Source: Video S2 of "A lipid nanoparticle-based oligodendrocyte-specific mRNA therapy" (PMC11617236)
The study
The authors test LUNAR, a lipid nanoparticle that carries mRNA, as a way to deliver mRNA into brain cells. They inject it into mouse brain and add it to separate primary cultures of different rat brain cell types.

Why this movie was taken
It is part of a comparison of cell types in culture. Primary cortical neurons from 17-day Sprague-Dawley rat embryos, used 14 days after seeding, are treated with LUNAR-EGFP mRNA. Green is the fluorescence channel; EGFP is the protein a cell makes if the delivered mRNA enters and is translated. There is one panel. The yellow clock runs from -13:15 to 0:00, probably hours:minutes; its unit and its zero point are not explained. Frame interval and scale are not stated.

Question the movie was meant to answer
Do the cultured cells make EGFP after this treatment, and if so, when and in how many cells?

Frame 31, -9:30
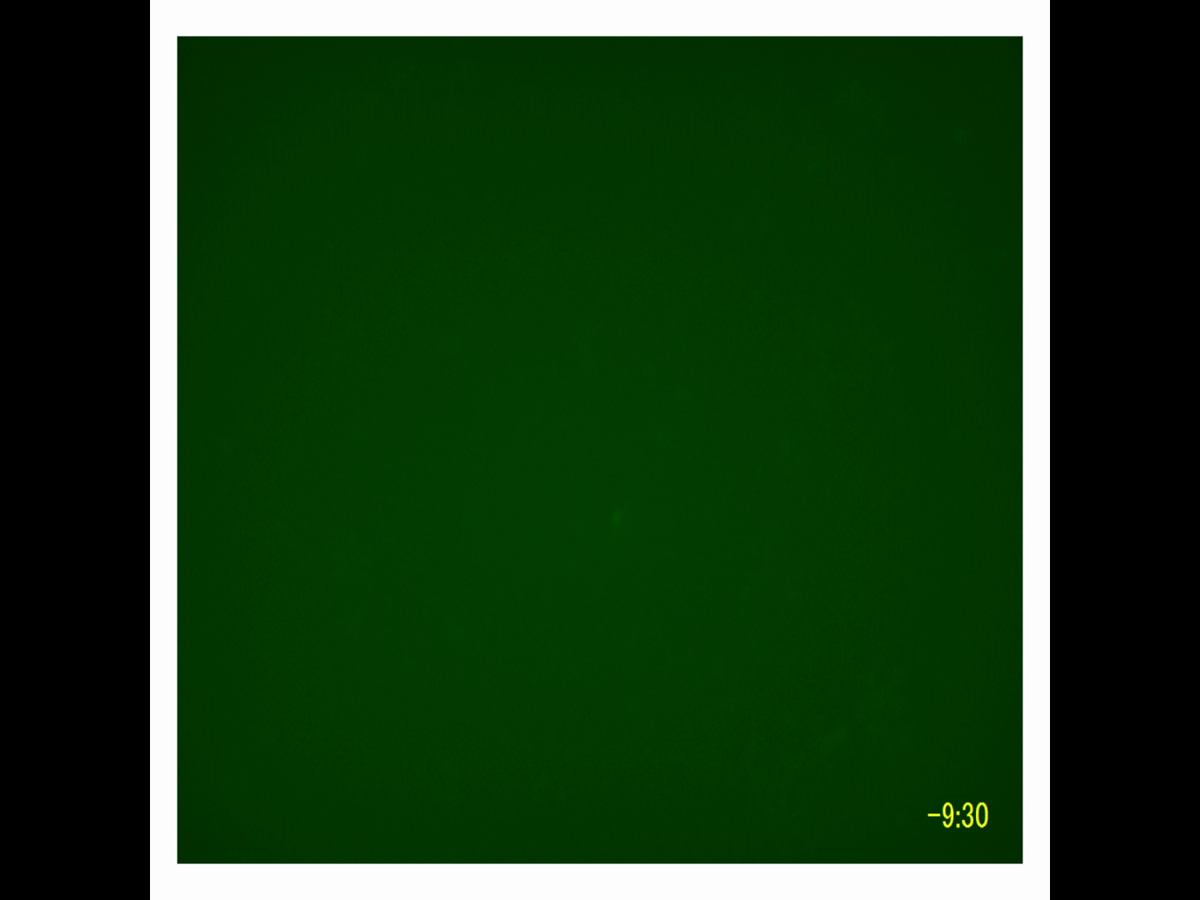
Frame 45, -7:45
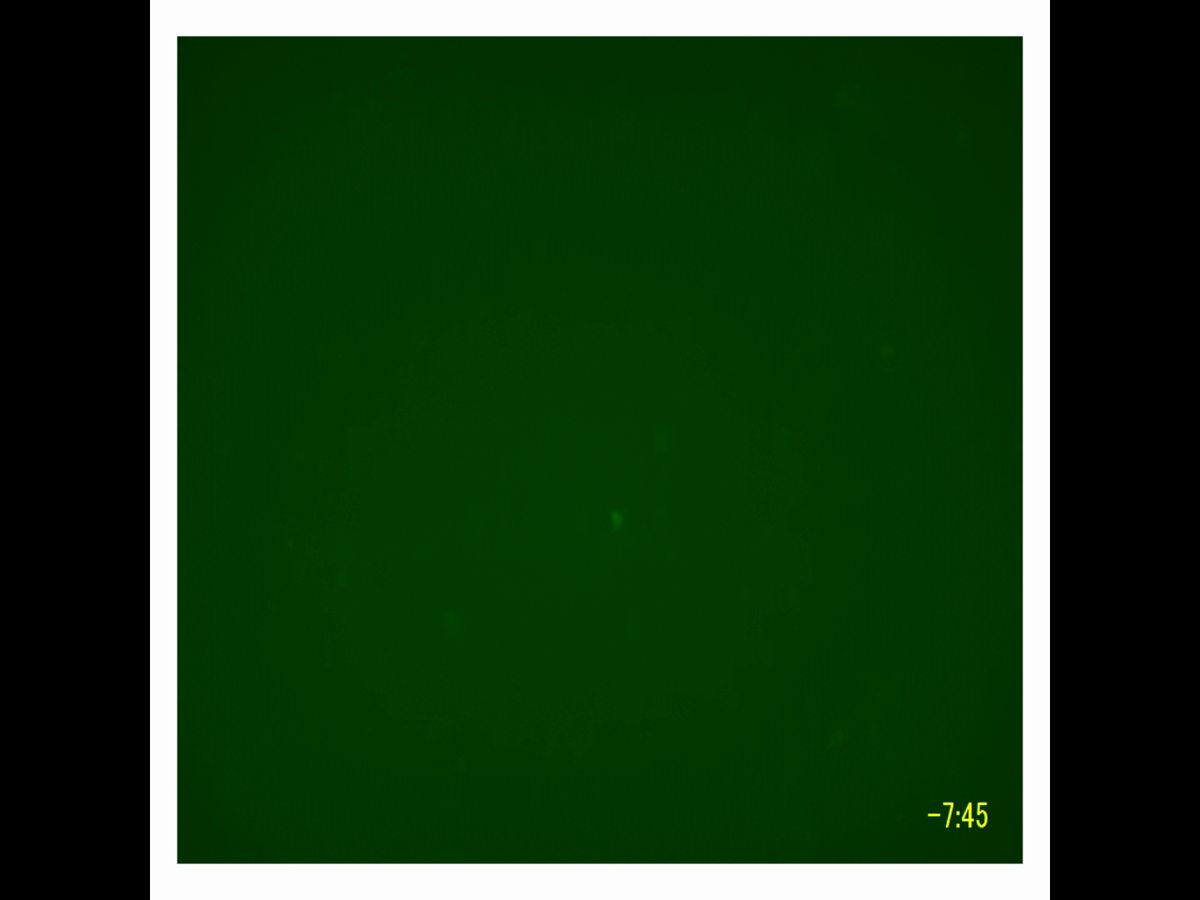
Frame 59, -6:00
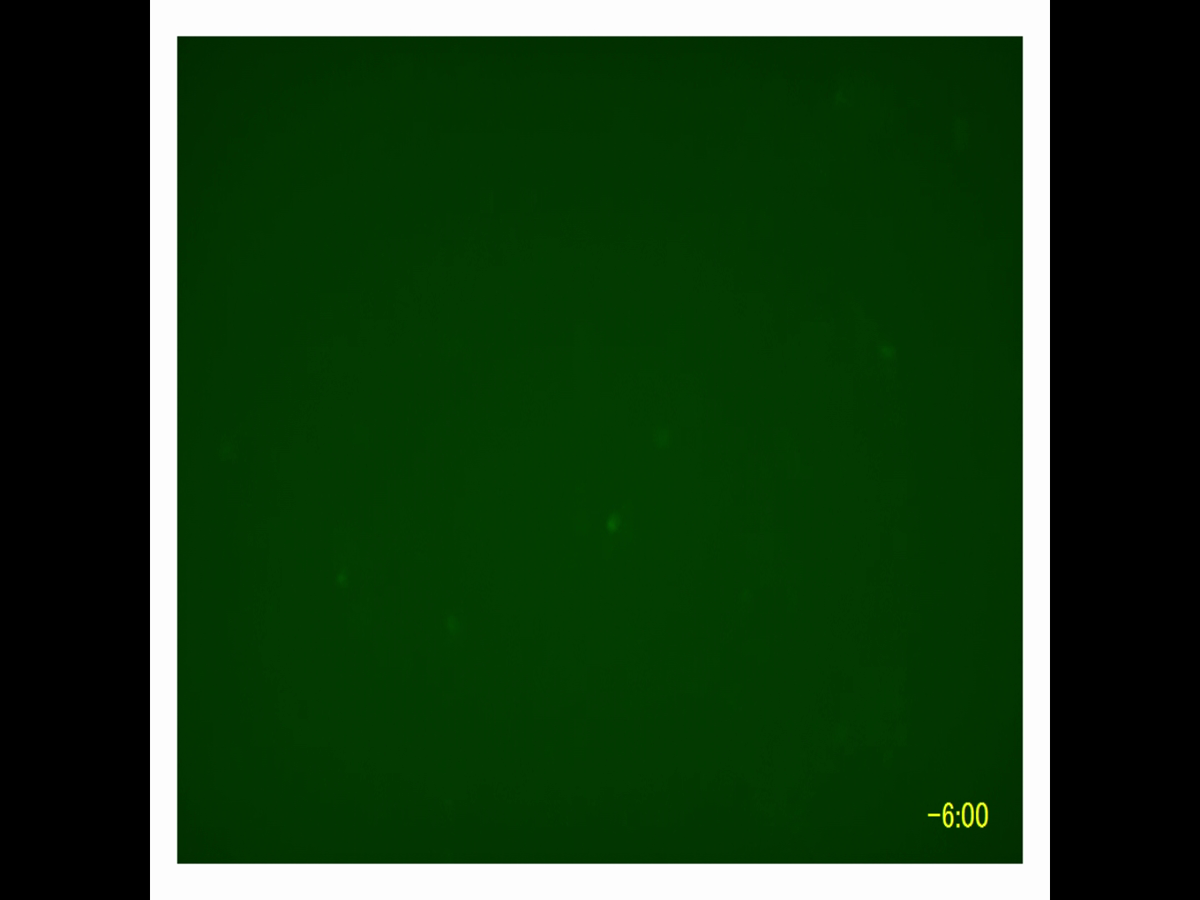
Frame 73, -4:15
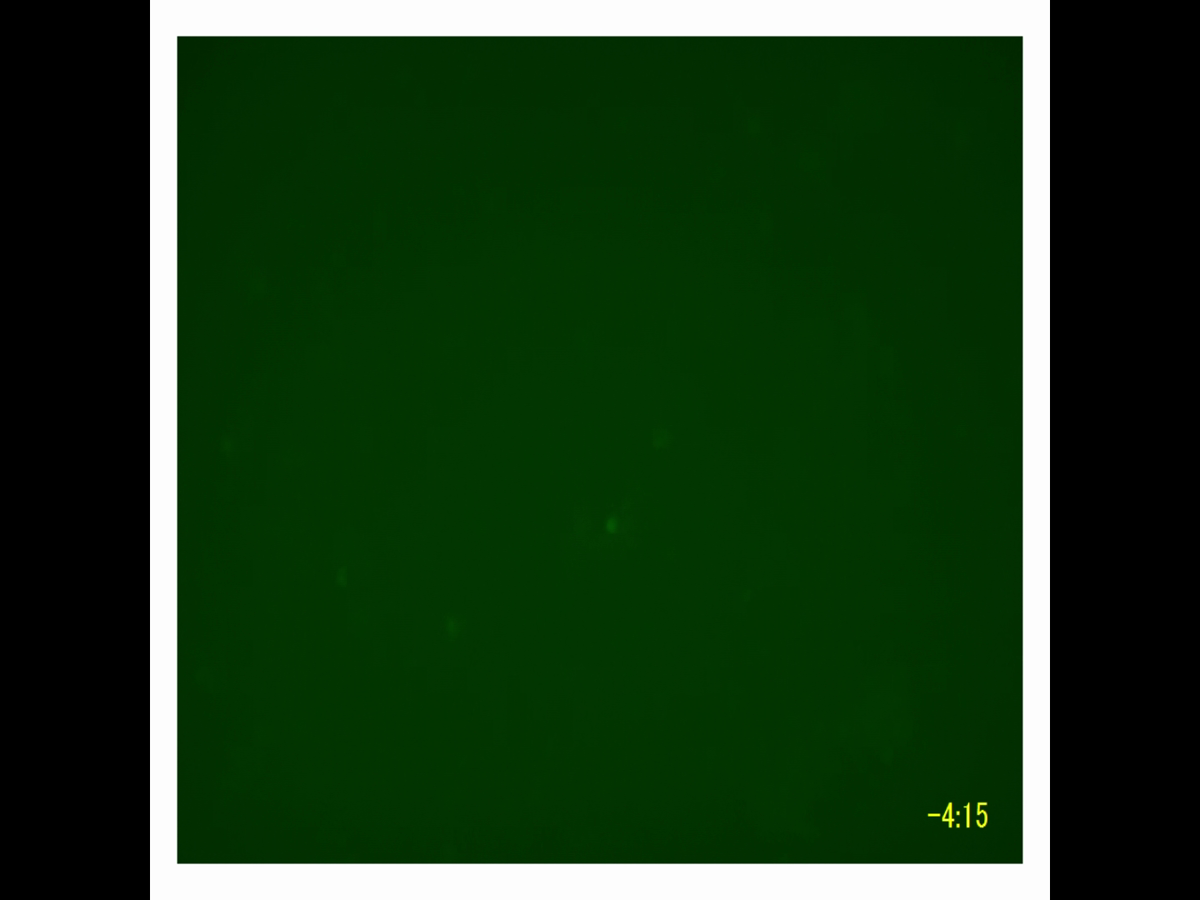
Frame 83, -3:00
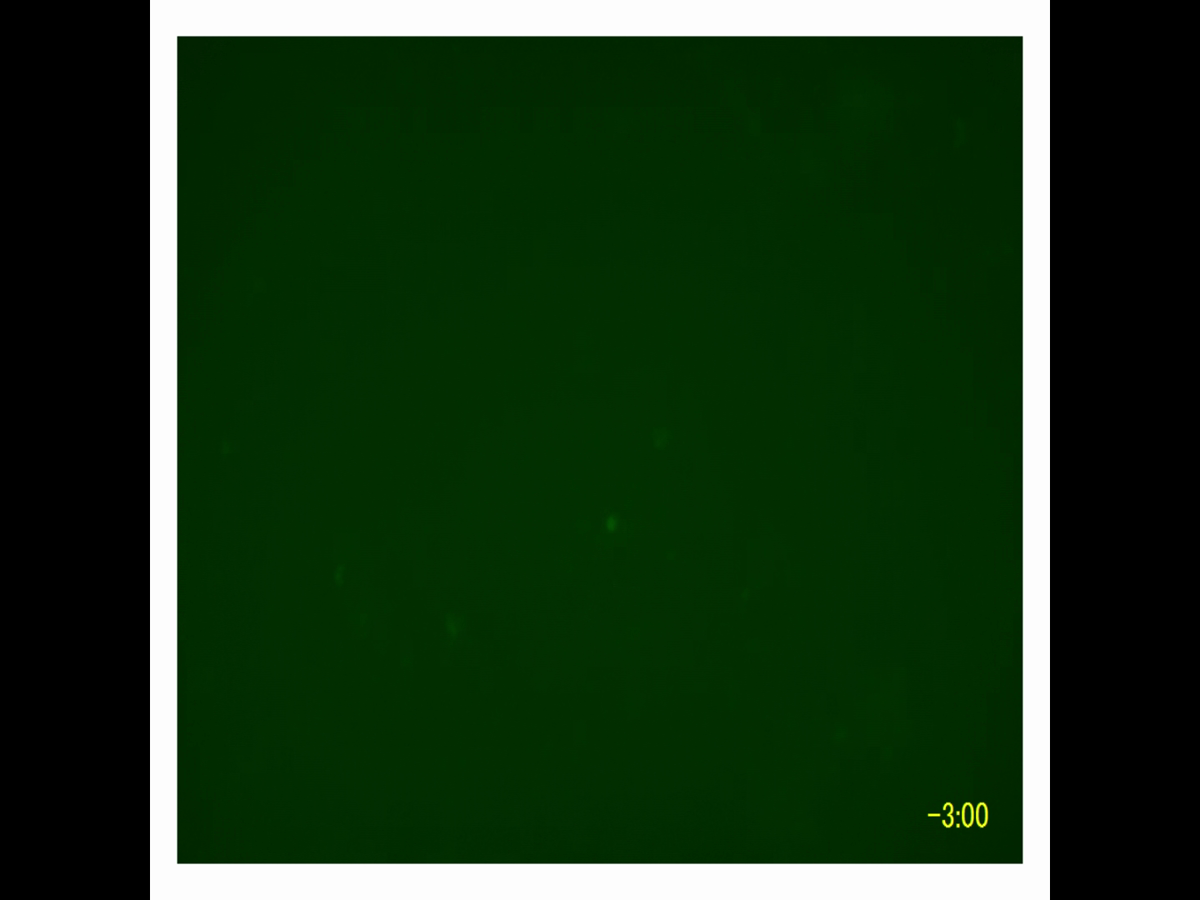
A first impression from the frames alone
The best candidate for EGFP expression brightens for about 2.5 clock units, then stops for eight. Seen: the cell is first detectable near -10:30, brightens in place until about -8:00, then stays nearly flat to 0:00 apart from short dips. Known: EGFP usually lasts half a day or longer, and delivered mRNA has a reported half-life of about 11 hours in other cells (PMC4169511), so a curve governed by ordinary mRNA decay should keep rising for longer. Inference: translation may have been cut off, for example by innate RNA sensing, the integrated stress response, rapid loss of a small mRNA dose or failing health. Bleaching that offsets slow synthesis, or a change in cell shape, could also flatten the curve. This matters because a neuron that takes up mRNA but translates it only briefly has a different problem from one that takes up none.

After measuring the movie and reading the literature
One rare green cell stops brightening early
In a neuron culture reported to make no green protein, one cell brightens from about 2.25 to 5.5 hours after the movie starts and then stays level for at least three hours, whereas 17 of 18 cells in the matching oligodendrocyte movie keep brightening to the end; why it stops is untested.

No test here identifies the cell as a neuron, the green signal as EGFP, or the cause of the stop. The movie has no viability dye, mRNA-free control or cell marker. What can be shown is a time course for one cell.

Video S2 is offered as evidence that neurons given LUNAR-EGFP mRNA make no EGFP. One central cell nonetheless becomes clearly green. Its tracked integrated light starts near 2.25 h, climbs about 1300 units per hour and breaks at 5.5 h (bootstrap 5.0-6.0); from 5 to 8.5 h the slope is -31 +/- 90. Pasted synthetic cells show that a continuing rise would have been read as about 1298 +/- 64 per hour. The eight-hour plateau is too strong a claim: after about 8.5 h the background falls from about 56 to 20 for an unknown reason, leaving about three secure hours.

In the oligodendrocyte movie, 17 of 18 cells keep rising, and full-length decay fits for those 17 need a message half-life of at least 6 h, against 1 h or less here. Ordinary mRNA decay is therefore a poor account, as the first reader argued. In published lipoplex-treated cells the peak comes near 20 h. Within the main movie the comparison is less clean: 3 of 7 other cells clearly gain over 5-8.5 h, but two of the three next brightest weakly fit slowing at 6.25-6.75 h. A shorter expression period across this culture is possible.

The stop coincides with a change in the cell. Between 5.75 and 6.0 h it shifts 3.4 px and its peak falls from 28.9 to 22.3; a rise ending in a step then fits better than a smooth hinge, though I chose the time after seeing the shift. This favours failing health. The evidence is limited: one oligodendrocyte-movie cell jumped 3.8 px and kept rising, the process fades gradually, and the cell's elongation partly returns. I give ill health about 38%, short-lived message 20%, autofluorescence 17%.

Reversed playback is not excluded, since the clock counts up to zero and the background read backwards resembles a start-up transient; matching onset times and the odd first frame favour forward play.

Fig. 2K already plots about 1% positive neurons, so a rare positive is expected; its kinetics are not described in the passages or supplements read. This is a real single-cell observation of modest interest, with its cause open.

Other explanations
(1) Small or short-lived functional mRNA dose, or shorter-lived expression in this culture, ~20%. For: fitted half-life of 1 h or less; cells (577,339) and (441,659) also fit breaks at 6.75 and 6.25 h with later slopes of 76 and 18/h within the stable-background window. Against: those hinges barely improve on a straight rise (residual ratios 1.57 and 1.39, versus 5.15 for the main cell), their mean slopes over 5-8.5 h are positive (416, 158/h), and the shift at t=6 is unexplained. (2) Green autofluorescence of an ailing cell, no EGFP, ~17%. For: dim (peak 29 versus about 160 in the brightest oligodendrocyte cell), no mRNA-free movie. Against: onset time and smooth rise in a cell that still has a process. (3) RNA sensing or integrated stress response as the primary cause, ~8%; not tested by anything here. (4) Reversed playback, ~9%. For: negative clock; background read backwards rises and saturates like a start-up transient. Against: forward onsets match the oligodendrocyte movie; first frame is dimmer and displaced, as at a start, though that registration is unreliable. (5) Bleaching, focus, light or display, ~8%. Against: steady background to 8.5 h, 3 of 7 other cells clearly rising in that window, recovery test passed, no saturation. Bleaching against slow synthesis in this cell is not excluded; equal exposure in the two movies is not stated.

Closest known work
Nearest opened: PMC4169511 (passages). Single lipoplex-transfected cells show delay, rise and steady state; peak GFP averages about 20 h (SD 5.5). Same: the curve shape. Different: here the level is reached near 5.5 h in a neuron culture given an LNP. PMC6145106 (opened, passages): live video of mRNA particle uptake and translation in dendritic cells; cites in vivo translation half-lives of about 7 h and over 20 h; no early abrupt stop in the passages read. Summaries only, not opened: PMC6345847 and PMC5003484 (timing of nanoparticle-induced death), PMC6466792 (low transfection of primary neurons), PMC10329692 (shrinkage and neurite retraction in dying neuronal cells). Left as new: only the early, abrupt stop in 1 cell of this culture, next to 0 of 18 in the oligodendrocyte movie.

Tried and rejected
Fixed-aperture integration: the small aperture falsely suggested a continued rise because the cell moved into it; tracking corrected it. First spot search and first registration locked on to the white border. Black-level shift as the cause of late dimming: edge/centre ratio stays 0.75-0.85, which argues against it but does not separate lamp from medium. Saturation rejected. Whole-field shift at t=6: neighbours show no common shift of that size. Clear rounding with sudden process loss, claimed in my first draft: not borne out. Strict cell-specificity of the stop: weakened by the two candidate slowing neighbours. Searches for an mRNA-linked translation stop in single neurons found no match; weak evidence, open-access titles and abstracts only.

